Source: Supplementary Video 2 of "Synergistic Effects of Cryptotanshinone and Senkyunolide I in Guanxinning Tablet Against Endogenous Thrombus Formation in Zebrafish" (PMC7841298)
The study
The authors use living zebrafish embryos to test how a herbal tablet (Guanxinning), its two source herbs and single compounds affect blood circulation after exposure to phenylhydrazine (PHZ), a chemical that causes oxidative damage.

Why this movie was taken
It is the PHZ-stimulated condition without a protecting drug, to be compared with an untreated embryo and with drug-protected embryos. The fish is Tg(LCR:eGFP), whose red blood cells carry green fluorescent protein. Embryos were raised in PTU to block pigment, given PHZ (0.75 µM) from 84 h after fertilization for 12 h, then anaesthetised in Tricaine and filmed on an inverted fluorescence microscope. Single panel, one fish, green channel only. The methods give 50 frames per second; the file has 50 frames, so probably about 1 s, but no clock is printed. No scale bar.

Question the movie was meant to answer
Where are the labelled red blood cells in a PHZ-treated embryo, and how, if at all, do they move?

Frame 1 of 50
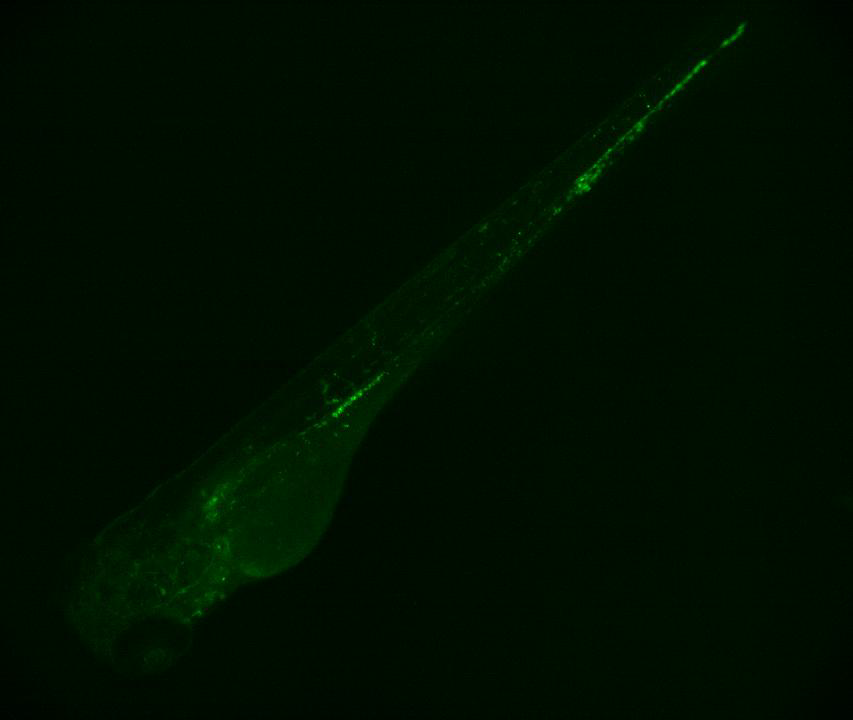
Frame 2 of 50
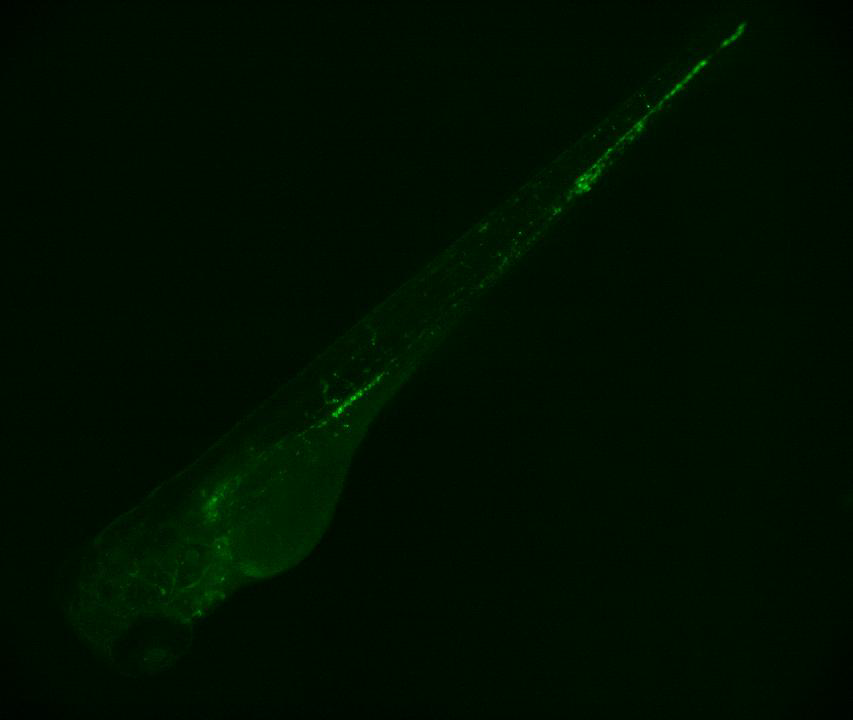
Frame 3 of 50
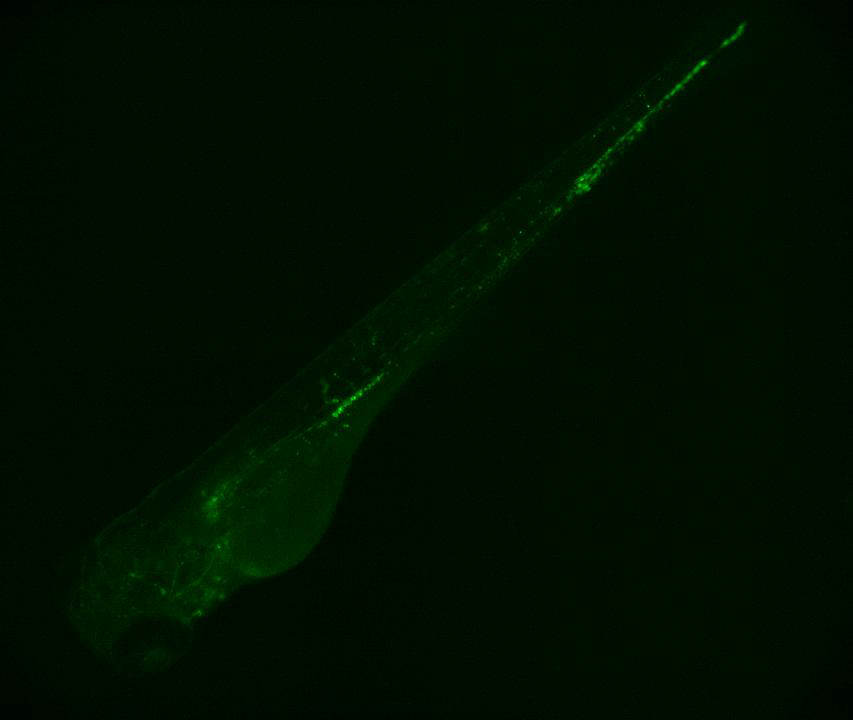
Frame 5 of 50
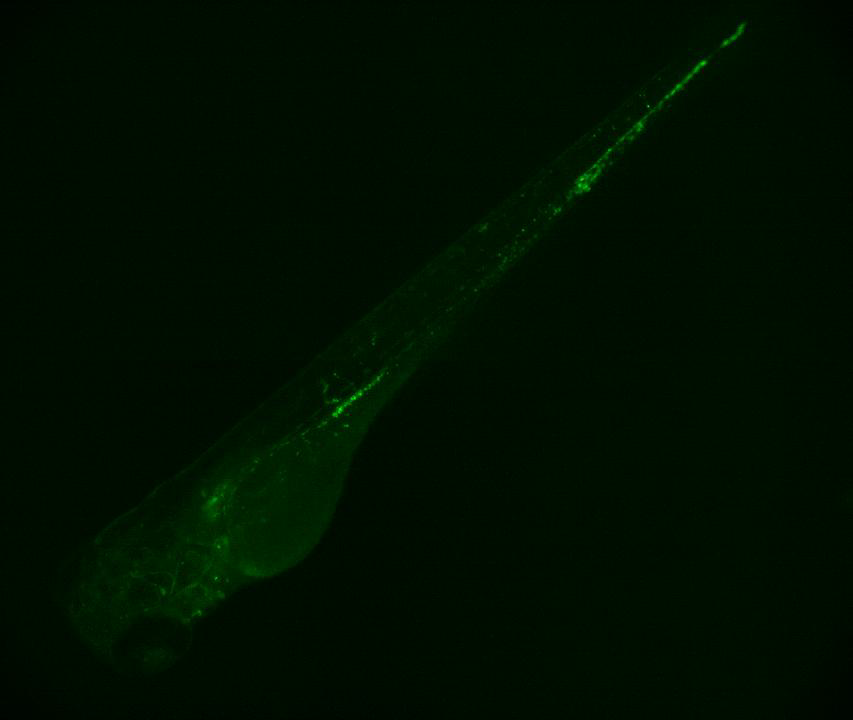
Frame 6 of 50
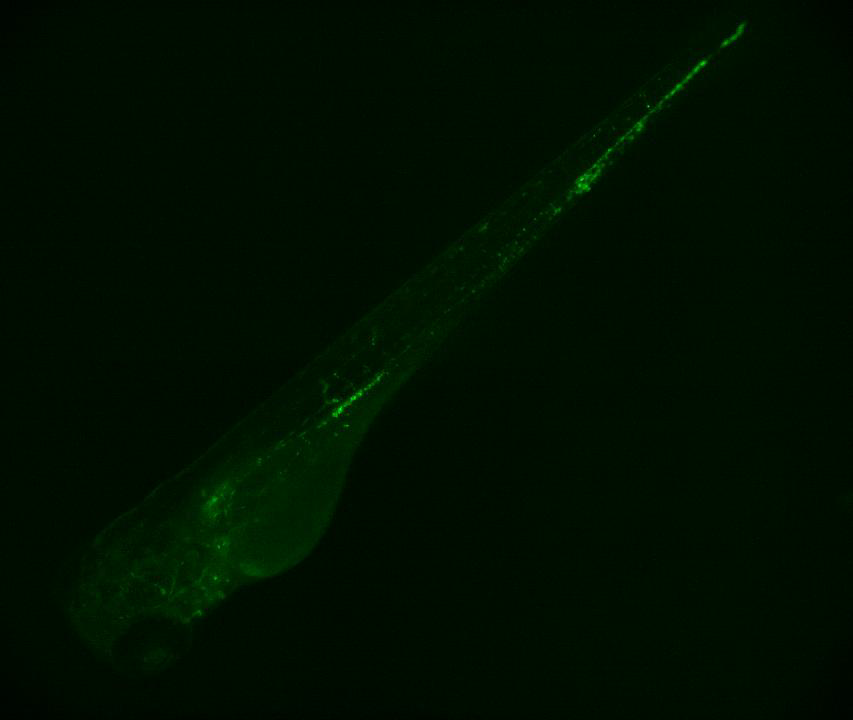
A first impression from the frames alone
Arterial blood turns back through intersegmental vessels ahead of a packed, motionless tail. The tail file and clump keep their pattern in all frames while sparse cells move in the trunk. Per the earlier tracking, one bright cell slows toward the clump, then turns dorsally into an intersegmental vessel near frame 39, while other cells descend the next one toward the vein. Inference: the intersegmental network acts as a relief shunt that keeps trunk flow going when the distal artery is closed. The shunt could also hold the block in place by removing the pressure needed to clear it.

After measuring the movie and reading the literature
Blood detours through the last open side vessel
In one zebrafish embryo whose tail vessels are packed with motionless red cells, all four cells seen to reach the end of the moving artery climbed the last open side branch instead of entering the tail, and blood returned by a neighbouring vessel to the vein.

Red cells in this one PHZ-treated embryo are in two states. In the tail they form a packed file and clump that keep their pattern for 50 frames; ahead of it, sparse cells still circulate. The question was what happens where the two meet.

The cause was not tested: there is no film of this fish before the block, no plasma dye, no vessel label and no occlusion experiment. What can be tested is the route, and it holds. Of the cells that complete their arrival at the last moving point of the aorta, 4 of 4 appear next in the same ascending intersegmental vessel and 0 of 4 go straight on. Artificial cells added past the turn were recovered down to 8 grey levels, while the real arrivals peak at 10-39, so cells like these would not have been missed. Other cells descend a neighbouring vessel, and the first moving venous cells appear where it empties. No single cell was followed round the whole loop.

Two details went against the first reading. The bright cell does not brake before the clump; it is already slow and speeds up after turning. And aortic speed does not fall at every open branch: it stays high past two of them, then drops from about 5 to 2 px/frame near a third and to about 1.4 further on.

In 4 of 4 comparison red-cell movies, one untreated and three drug-protected, the aorta continues to or near the tail end, even where a small packed tip remains. In a second PHZ fish, 1 labelled platelet makes the same up-and-over trip, but one cell cannot show that the artery behind was shut.

The simplest reading is passive: lose the tail loop and the last open rung becomes the end of the circuit. "Relief shunt" overstates it, since other rungs upstream are open. The idea that it holds the plug in place is untested. A narrowed aorta behind the turn, or plasma still crossing, cannot be excluded.

The source paper reports obstruction, counts cells at one vein position and shows packed stretches or clumps in Figures 1C and 4C, but no text or figure examined describes the route. The principle is known: amputating the zebrafish tail routes blood cells through nearby segmental arteries, most clearly the one beside the cut (PMC8971683). What is left as new is the same detour ahead of a packed plug in a drug-screening model, in one fish. If it recurs, flow counts there would depend on where along the shortened loop they are taken.

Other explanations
1. Ordinary anatomy only: intersegmental vessels normally take aortic cells, unrelated to the block. For: video 1 has moving intersegmental vessels along the trunk. Against: 0 of 4 cells go straight on here, and in 4 of 4 comparison red-cell movies the aorta continues. The vessel is normal; being terminal is not. About 10% as the whole explanation.
2. The aorta behind the turn is narrowed or collapsed, and packing is secondary. For: a dark stretch of about 20 px lies between the turn and the dense file. Against: nothing measured. About 25% as a contribution; same detour.
3. Plasma, or cells dimmer than about 8 grey levels, still cross. Not excluded. About 20%.
4. Tracking, splice or codec artefact: under 2%.

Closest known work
Nearest: PMC8971683 (opened). Tail amputation at 3 dpf severs the zebrafish aorta-to-vein loop; labelled blood cells are routed through nearby segmental arteries, with raised cell concentration and peak shear in the artery next to the cut (n = 3). Same: losing the distal loop makes the last segmental artery the end route. Left as new: a packed red-cell plug after PHZ instead of a cut, with 4 of 4 cells turning in one fish.
PMC5747476 (opened): normal 4 dpf trunk as a ladder in parallel with the tail connection; no blocked tail in the passages read.
PMC10721208 (opened): flow model; states, citing earlier work, that a clot in a local vessel can redistribute flow around it.
PMC8594921 (opened): red-cell clots in the caudal vein plexus of smarca5 mutants, and cites PHZ caudal-vein thrombosis; passages read describe no rerouting.
PHZ screens PMC12298986 and PMC8621365: not opened, abstract openings only.

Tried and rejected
Braking toward the clump: rejected, speed is steady at about 1.4-1.6 px/frame over the last stretch. My first reading that aortic speed falls at each side branch: narrowed, since the finer profile shows no fall at two open branches. Upstream fits are noisy (4.8-7.8 in overlapping windows; 6.9-9.7 in the most rostral segment). Movement inside the tail file: best fit zero, but dim added cells were also missed there at 8 grey levels. The untouched 16-px segment that includes the turn fits 1.3 px/frame at a correlation of only 0.14. Tail speeds in videos 1, 4 and 5 hit the search limit and are not compared; video 3 gave 3.9. Frame rate: the heart signal in videos 3-5 repeats about 9-10 times in 50 frames, which at 50 frames/s would be 9-10 beats per second, implausibly fast, so the files probably span 3-4 s (inference). Speeds are left in px/frame.

